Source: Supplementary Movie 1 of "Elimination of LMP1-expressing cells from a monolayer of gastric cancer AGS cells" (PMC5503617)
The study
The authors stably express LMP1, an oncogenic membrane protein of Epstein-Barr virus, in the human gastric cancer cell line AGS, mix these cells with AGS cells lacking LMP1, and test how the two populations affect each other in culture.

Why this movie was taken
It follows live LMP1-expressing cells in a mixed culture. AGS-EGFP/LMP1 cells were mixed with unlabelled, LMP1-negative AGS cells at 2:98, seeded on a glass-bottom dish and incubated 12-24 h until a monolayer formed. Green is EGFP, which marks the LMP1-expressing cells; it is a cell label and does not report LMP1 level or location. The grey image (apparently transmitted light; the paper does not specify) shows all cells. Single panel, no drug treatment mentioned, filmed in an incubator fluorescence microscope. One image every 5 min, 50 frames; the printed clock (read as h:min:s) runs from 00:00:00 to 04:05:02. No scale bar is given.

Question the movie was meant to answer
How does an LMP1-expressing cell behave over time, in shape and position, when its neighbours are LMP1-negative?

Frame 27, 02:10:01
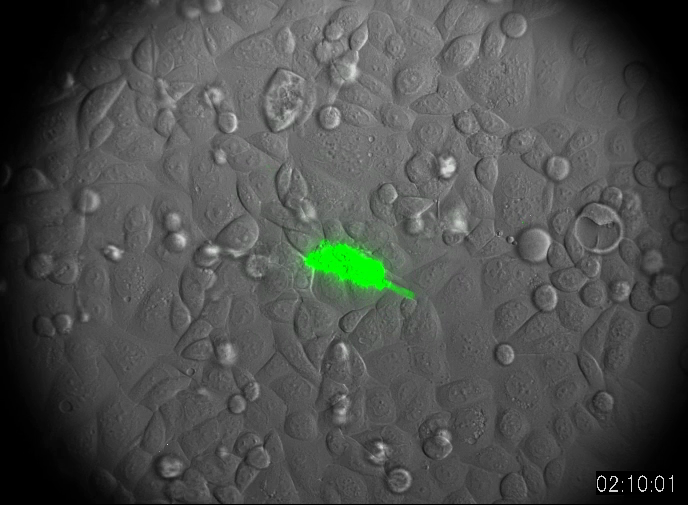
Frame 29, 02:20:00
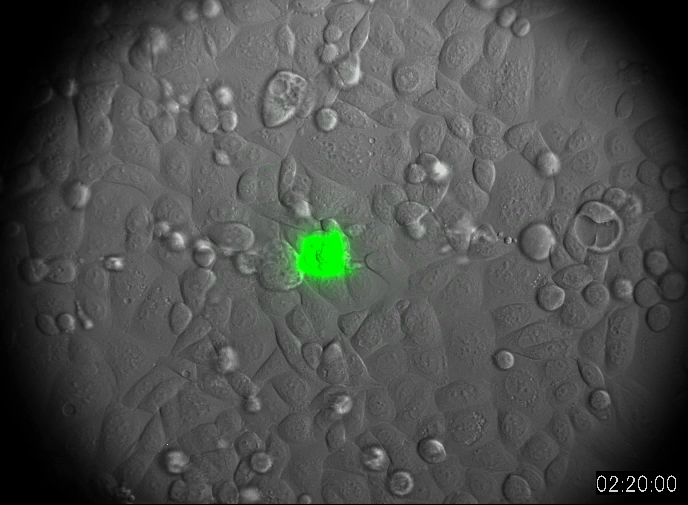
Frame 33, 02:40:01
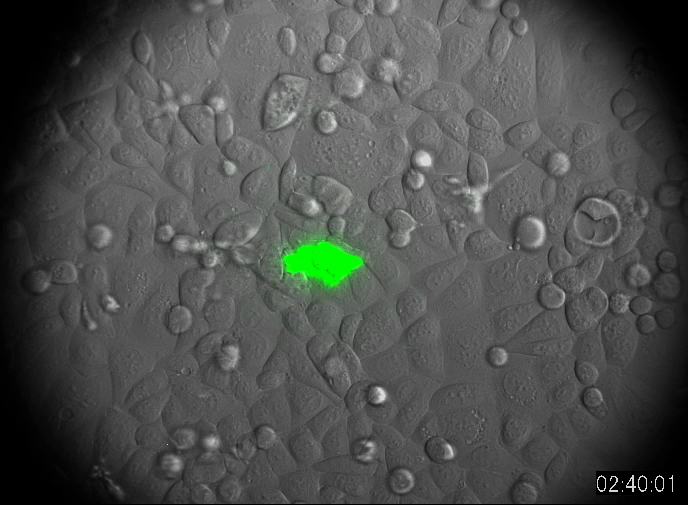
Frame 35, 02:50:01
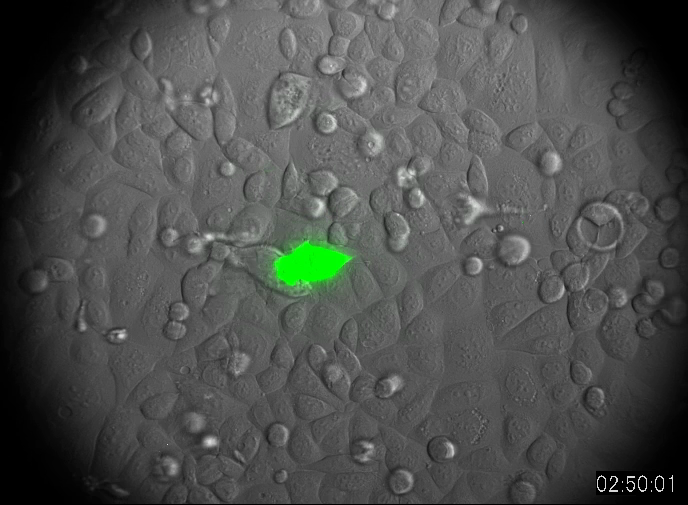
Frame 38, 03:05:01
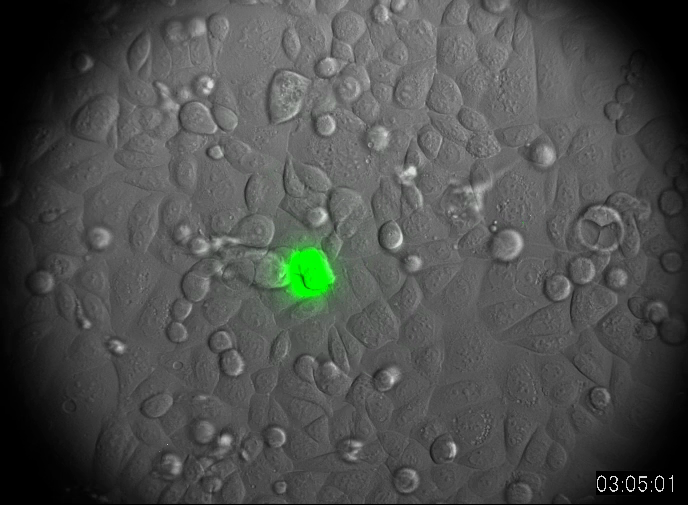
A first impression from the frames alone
A reversible compaction about 50 min before the terminal one: possible aborted extrusion. The cell loses its tail and becomes compact and square by 02:20. It respreads with points on both sides by 02:40, takes a small step by 02:50, then rounds within one 5 min interval by 02:55 and is gone by 03:10. Extrusion is usually described as a single commitment. Here a full contraction is undone before a second one goes to completion. Inference: departure may need a threshold, such as loss of the last adhesions or a neighbour response, that the first contraction did not reach. One cell only, so this could be coincidence.

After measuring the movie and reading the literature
A cell rounds, re-stretches, then leaves the sheet
One green cancer cell carrying a viral protein squared up, partly stretched out again and then balled up and vanished from view; rounding that is undone instead of ending in extrusion is already documented in other cells carrying a cancer gene.

This is one cell in one movie, and the test the idea most needs cannot be run: there is no height information, so the movie cannot show whether the cell was still in the sheet at its first compaction. Nor is there an EGFP-only movie or a marker of adhesion or myosin.

What is seen is a real change of shape. By 02:20 the cell has pulled in its lower-right tail and become nearly square (aspect ratio 2.6 to 1.1, length 105 to 63 px). By 02:40-02:50 it is pointed again (1.4-1.75), at 02:55 it is round (1.02), and at 03:10 it is gone. Edge blur follows: 10.4, 14.4, about 12, then 14.5-16.6 px, against usual variation of 0.6 px.

Several measurements count against the original wording. Footprint area does not recover at the lower thresholds. The first compaction is less round and larger than the last. The two are 35 min apart, not 50. An earlier contraction at 01:25-01:40 was also followed by re-lengthening, but only marginally above noise.

Two of three contractions are clear one-end retractions with the other end advancing, as in a crawling cell; the final one is only slightly one-sided. Stepwise loss of anchorage is therefore the simplest account, about 50% likely, with adhesion itself inferred. Partial adhesion loss is known to promote rounding and further loss. The rebounds do not get smaller, which this account would have predicted.

Ground the cell vacates is covered by other cells in the next frame, which fits a cell already lying above the sheet. After it disappears, neighbours show slight inward motion in 4 of 5 intervals, none beyond random sites. A positive control shows that the test sees about 2 px or more per interval, so slow closure, or closure inside 5 min, remains possible. An unlabelled cell that is round for hours later respreads without visible division. It too seems to lie above the sheet, so it shows only that respreading is not peculiar to LMP1 cells.

The source paper prints part of the sequence (Fig. 3B) without comment. Its blebbistatin data support a role for myosin in extrusion generally, not in this reversal. Failed extrusions, in which rounded cells return to the sheet, are already defined and counted for vSrc cells, and pulsed departure is known in mouse gastrulation. What remains new is one uncontrolled LMP1 example; a departure threshold is untested.

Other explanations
(a) Aborted extrusion of an in-sheet cell, then success. For: shape and edge blur both reverse; failed extrusions exist in vSrc cells; 4 of 5 intervals after departure have slightly inward flow (-0.18, +0.15, -0.18, -0.18, -0.06), and the left neighbour and a pointed cell occupy or reach into the footprint at fr39-41. Against: monolayer cells already fill vacated ground in the first visible frame, and none of those flows stands out from random sites (SD 0.20-0.31). Positive control: imposed inward motion of 1, 2, 4 and 8 px reads -0.40, -0.61, -0.89 and -0.84, so the test detects about 2 px or more per interval; slower flow, and closure within the 5 min before fr39, are not excluded. About 25%.
(b) Already above the sheet, so the first compaction is migration and the last is detachment. For: vacated ground is filled at once, and the legend says extruded cells migrate above the monolayer. Against: opaque green hides what lay beneath, and fast closure would look the same. About 45% for its position from fr19 on; compatible with the best explanation.
(c) Ordinary AGS rounding and respreading. One unlabelled cell (1 followed, not a census) is round in nearly all viewed frames from fr1 to fr41, deforms at fr31-32, and is a spindle by fr44-46 with no visible division. It is a weak control: neighbour borders show through it, so it probably lies above the sheet, and it stays round for hours. About 40% that nothing LMP1-specific is involved.
(d) Mitotic rounding: under 5%; no division, compact for about 5-10 min.
(e) Drift or display artefact: under 5% for shape; area regain is ambiguous.
(b) and (c) overlap with the others, so the figures do not sum to 100%.

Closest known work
Nearest: PMC6224566 (opened), zebrafish vSrc cells. It defines and counts failed extrusions: cells that rounded up and then returned to the monolayer without division or extrusion over 4 h, increased by dominant-negative Anillin. Same: reversible rounding in an oncogene-bearing cell. Differs: in vivo, different oncogene; in the passages read, no later success by the same cell. What is left as new is only that one LMP1 cell rounds, re-extends and departs within 50 min, with its position in the sheet unproven.
PMC10171865 (opened), mouse gastrulation: pulsed ratchet-like apical constriction, generally two to four phases, 5 min sampling. Differs: apical area measured, exit is ingression, minimal expansion.
PMC10165398 (opened), HeLa: partial adhesion loss drives rounding; detached cells can respread. Differs: enzymatic trigger, no extrusion.
PMC6548300 (opened), MDCK RasV12: normal neighbours make single mutant cells round and contractile. No reversible cycles in the passages read.
PMC9233712: search result only, not opened.

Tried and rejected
Drift or splices: rejected. Threshold effect: four thresholds; shape reversal holds, area regain does not. Progressively shrinking rebounds: my own earlier idea, withdrawn (14 px then 15 px). Loss of one end at every contraction: clear in 2 of 3 only. Absence of gap closure: withdrawn as a firm claim; the flow test now has a positive control and misses motion below about 2 px per interval. Faint green near x 328-336, y 259 (20 levels at fr39, 4-6 later) could be residue, drifting fluorescence or compression, so not used. Field-mean green 3.66 -> 1.15 -> 0.20 over fr38-40 fits the cell leaving the focal volume but does not prove it. Searches for reversible extrusion in LMP1 cells gave nothing direct.

